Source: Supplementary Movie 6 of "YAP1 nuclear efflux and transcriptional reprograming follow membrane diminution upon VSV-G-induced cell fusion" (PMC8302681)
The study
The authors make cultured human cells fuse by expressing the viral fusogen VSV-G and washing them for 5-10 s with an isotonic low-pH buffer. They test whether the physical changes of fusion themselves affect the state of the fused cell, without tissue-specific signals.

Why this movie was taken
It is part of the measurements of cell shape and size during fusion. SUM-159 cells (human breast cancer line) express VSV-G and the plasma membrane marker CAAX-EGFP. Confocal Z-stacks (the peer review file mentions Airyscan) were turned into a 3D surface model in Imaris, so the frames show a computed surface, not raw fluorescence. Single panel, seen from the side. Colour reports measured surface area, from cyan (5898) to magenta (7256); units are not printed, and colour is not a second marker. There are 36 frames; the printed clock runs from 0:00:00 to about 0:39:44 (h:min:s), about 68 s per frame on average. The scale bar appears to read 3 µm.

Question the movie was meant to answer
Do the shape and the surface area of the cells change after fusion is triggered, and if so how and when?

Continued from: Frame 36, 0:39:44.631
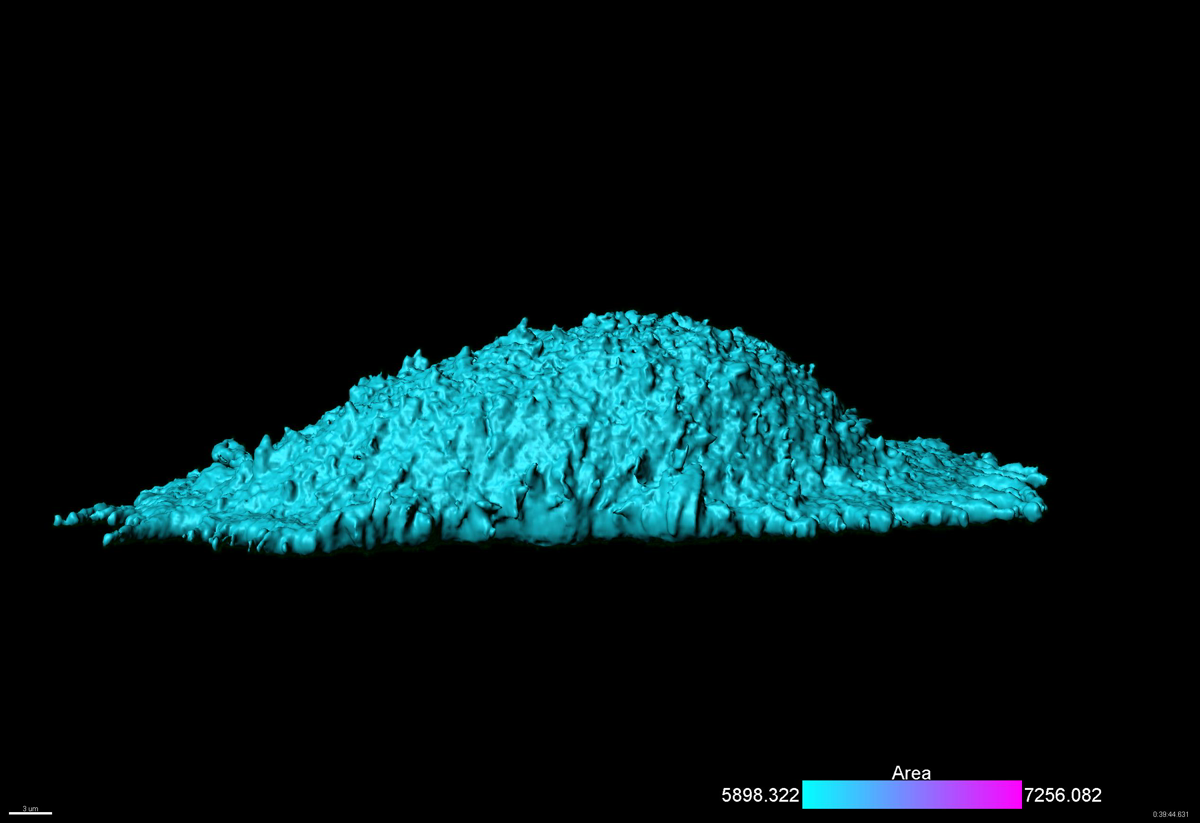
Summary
VSV-G, refolded by the low-pH wash, is known to draw neighbouring membranes together until a pore opens. The two cells then share cytoplasm, membrane and probably one contractile cortex, while adhesions resist rounding. In this movie two SUM-159 cells begin as separate domes joined by a saddle. Within about 5 minutes both domes sink and the saddle fills to a third of its depth; it then stalls until about 19 minutes. Meanwhile the surface grows spikes, then short bumps, and the seam blurs. Measured area dips by about 3% in the first minute, recovers, and peaks at about 7–10 minutes. From 10–11 minutes it declines almost continuously, with brief pauses, to a minimum at 37–39 minutes, and recovers slightly in the last frame. The saddle fills again from about 20 minutes, nearly disappears by 27–28 and is gone by about 30. The cell then heaps into a single peak, finally slightly taller than the starting domes. The footprint shortens by about 6% after 11 minutes: the right margin retracts, while the left one thins to beaded strands with rounded knobs on the skirt above. Cortical tension and net endocytosis are probable drivers, but neither is shown.

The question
Yes, both change. Shape goes from two domes (0:00) through a flattened pair (11:21) and two domes drawing together (22:42) to a near-single mound (28:23) and one compact peak (39:44). Measured area is about 2% below its peak at 0:00 and 11:21, 7% below at 17:02, 11% at 22:42, 14% at 28:23 and 17% at 34:03 and 39:44. The full fall, peak to minimum, is nearly 19%. The movie answers clearly for this pair's computed surface, but only partly for fusion in general. It does not mark pore opening, so timing relative to fusion is uncertain. In the study's movie of cytoplasmic mixing, label enters the first neighbour within about a minute and others over several minutes, so mixing here probably preceded the area loss. The movie shows one pair without an unfused, acid-washed control, and dimming or unresolved folds could exaggerate the loss.

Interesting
First, area loss begins while the saddle is stalled, some 8–9 minutes before the two domes start to merge, so dome merging cannot be its only cause. Slack membrane may be taken up first: in other adherent cells a drop in membrane tension, or de-adhesion, rapidly raises a dynamin-independent endocytic pathway (PMC6181995). My confidence is high for the order in this pair and low for the cause. Imaging cytosolic dye exchange and labelled endocytosis together would test this, with GBF1 inhibited as well as dynamin, because blocking dynamin alone could miss that route.

Second, the pair flattens and roughens before it heaps up. This could be recovery from the acid wash, or a temporary cortical softening followed by contraction. Short protrusions also multiply in the study's light-sheet movie of fusing cells, which argues against a pure reconstruction artefact. Confidence is moderate for the shape sequence and low for either cause. Unfused cells given the same wash, cells treated with a myosin II inhibitor, and a membrane tension probe would help separate these.

Third, upright folds remain at the former junction after the saddle disappears. They could be slack membrane or remnants of the contact; in the study's cross-section movie, a piece of the old contact wall still hangs inside one fused pair at 33 minutes. Axial blur may lengthen the folds. Confidence is low. Higher-resolution live imaging of F-actin and membrane, followed by electron microscopy of the same cell, would test this.

